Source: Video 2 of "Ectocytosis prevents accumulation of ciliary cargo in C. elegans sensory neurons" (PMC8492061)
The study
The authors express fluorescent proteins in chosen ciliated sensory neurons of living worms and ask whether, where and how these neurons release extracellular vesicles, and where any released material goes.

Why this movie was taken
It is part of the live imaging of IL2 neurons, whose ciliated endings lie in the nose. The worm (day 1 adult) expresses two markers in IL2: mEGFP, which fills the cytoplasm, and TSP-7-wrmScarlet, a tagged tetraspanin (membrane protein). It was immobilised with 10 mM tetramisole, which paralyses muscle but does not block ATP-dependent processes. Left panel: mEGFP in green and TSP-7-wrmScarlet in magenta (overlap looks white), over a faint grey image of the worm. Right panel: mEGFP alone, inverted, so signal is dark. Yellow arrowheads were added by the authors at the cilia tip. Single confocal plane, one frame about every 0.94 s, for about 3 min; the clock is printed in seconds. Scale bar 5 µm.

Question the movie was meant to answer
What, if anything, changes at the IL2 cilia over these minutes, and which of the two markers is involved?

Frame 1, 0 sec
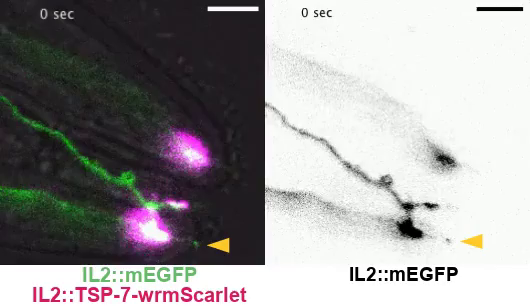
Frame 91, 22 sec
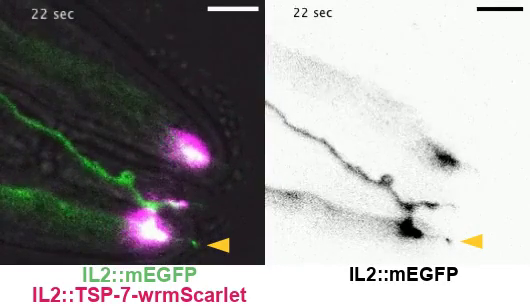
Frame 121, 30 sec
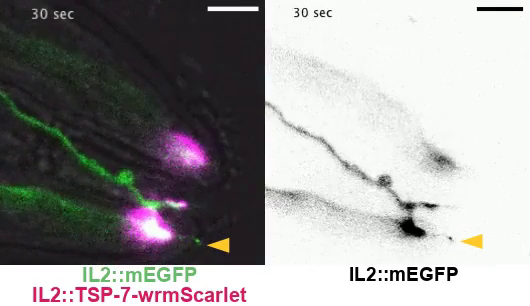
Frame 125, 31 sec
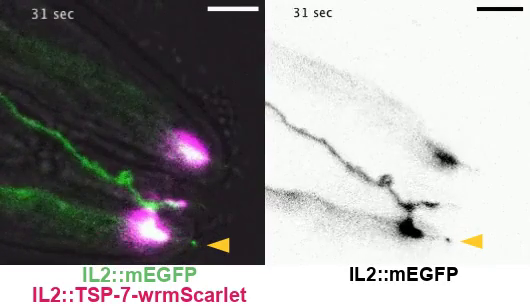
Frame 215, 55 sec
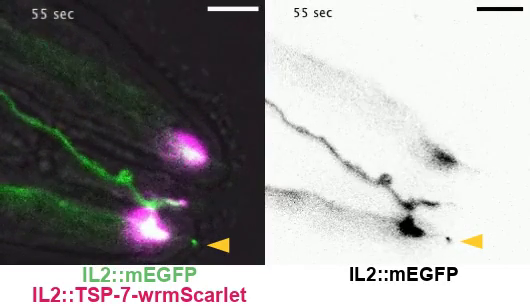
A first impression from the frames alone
Cytoplasm accumulates at the tip over minutes, far slower than free GFP should equilibrate. Seen: mEGFP at the tip rises about 2.7-fold by 154 s and the spot widens from about 0.36 to 0.6 µm, while mEGFP in the endings and dendrite changes little. Established: soluble GFP crosses a few micrometres of cilium in seconds in mammalian cells. Inference: supply of tip membrane, slow swelling driven by pressure or osmosis, or a narrow neck sets the pace. The thin, dim thread behind a bright bulb fits a neck, but a thin thread would also look dim because of its small volume.

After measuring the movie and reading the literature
Cilium-tip bud fills about as slowly as it swells
A bud at the tip of one worm sensory cilium gained cell fluid over about two and a half minutes while it slowly swelled, so the slow filling does not by itself show that the protein struggles to get in.

The tip bud of the first marked IL2 cilium gains cytoplasmic mEGFP slowly: about 3-fold in an aperture and 4-fold by Gaussian fit over 154 s, in both panels, while dendrite and background barely move. The spot widens from about 0.39 to 0.52 um at 151-152 s and about 0.6 um just before release. This is one bud. A second, larger bud in Video 3 also grows over minutes, so 2 of 2 measured buds agree; Video 4 shows none growing. Slow focus change as sole cause is unlikely, because amount and width rise together and neighbours are nearly steady. It may contribute to the late dimming at 154-160 s, when amount stops rising.

The offered interpretation lists membrane supply, slow swelling and a narrow neck. Its headline compares an amount with the time for a concentration to equalise. A bud that grows slowly and stays mixed with the shaft must gain mEGFP as slowly as it gains volume, with no barrier at all. The deciding test, bleaching the bud and timing recovery, cannot be run on these movies.

A weaker test is whether concentration changes during growth. Video 2 cannot answer: the result swings with the assumed blur, and falls under the larger values. Video 3 can, in 1 of 2 buds. From 40-60 s to scission its volume grows about 4.4-fold, and modelled concentration lies within 0.92-1.53 of its final value for any section thickness tried; from 80 s within 0.97-1.14. Signal does not fall after release. An estimate using 3.6 um2/s for GFP in mammalian cilia and assumed dimensions gives 4-16 s to fill a 0.6 um bud. Growth-limited filling is therefore the simpler reading, about 65%.

One measurement goes against it. Before about 30 s, the Video 3 bud dims from 83 to 49 units while it swells, a dilution that survives subtraction of 6-8% red cross-talk. A limiting shaft would do this; clipped red signal and uncertain early size prevent a firm claim. It is a single event.

What drives growth is untested: membrane flow, pressure and osmosis cannot be told apart. Whether bud and cilium concentrations are equal is also untested, because the endings are clipped. The source paper already reports tip ectosomes growing over about 150 s by a constant flow of membrane, and that Video 2 buds carry only mEGFP. It gives no filling curve. The observation is real and essentially published; the suggested anomaly is mostly not needed.

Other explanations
1. Restrictive neck or shaft limits mEGFP entry (about 20%). For: thin shaft; 1 of 1 testable bud shows a drop of central mEGFP from 83 to 49 units by 20-30 s during swelling, and wide-aperture mEGFP nearly flat (10.9k to 11.2k). The drop survives subtracting 6-8% red cross-talk (69.5 to 40.3; 64.9 to 37.5), though early red is clipped, so larger cross-talk is not excluded. Against: no comparable later dilution. 2. Slow focus change as the main cause (about 10%). For: single plane at 1 AU, drift, dimming at 154-160 s. Against: amount and width rise together, neighbouring structures are nearly steady, Video 3 growth is resolved. It is not excluded as a part. 3. Display scaling, averaging or bleaching (about 5%): background and dendrite are steady. 4. Membrane delivery versus pressure or osmosis as the drive for growth: untested, cannot be separated.

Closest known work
Nearest: PMC8492061 (source, passages and figures opened): same event, same movies, same time scale, credited to membrane flow. Left as new: only the measured mEGFP filling curve and the possible early dilution in one Video 3 bud. PMC5693955 (passages opened): GFP diffuses passively at 3.6 um2/s in mammalian primary cilia; no budding. PMC12633741 (passages opened): PI(4,5)P2 alters tip ectosome shedding in C. elegans; no filling kinetics in passages read. PMC9829181 (passages opened): membrane cargo on tip EVs; no soluble filling in passages read.

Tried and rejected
Concentration from Video 2 widths: ratio at 130-155 s relative to start is 0.91, 0.62 or 0.23 for blur of 0.25, 0.30 or 0.35 um, and falls further to 0.47, 0.29 or 0.09 at 156-160 s; the values favour dilution if anything, but are too dependent on blur to use. My earlier claim that concentration held from 25 s with 8-fold volume was narrowed after the section model: it is safe only from about 40-60 s (4.4-fold volume, within 0.92-1.53). Green and red radii disagree (0.19 against 0.58 um at the start), so 0-5 s values (1.7 to 25) are unusable. Wide-aperture Video 3 totals carry nose halo: the fitted slope is +82/s before and still +33/s after scission, although medians are flat. Free-vesicle tracking in checks locked onto the fixed upper ending and was discarded; redone in a check, where most rows after 168.3 s are mis-tracks. TSP-7 fall mixes dilution and bleaching, so membrane source was not inferred.

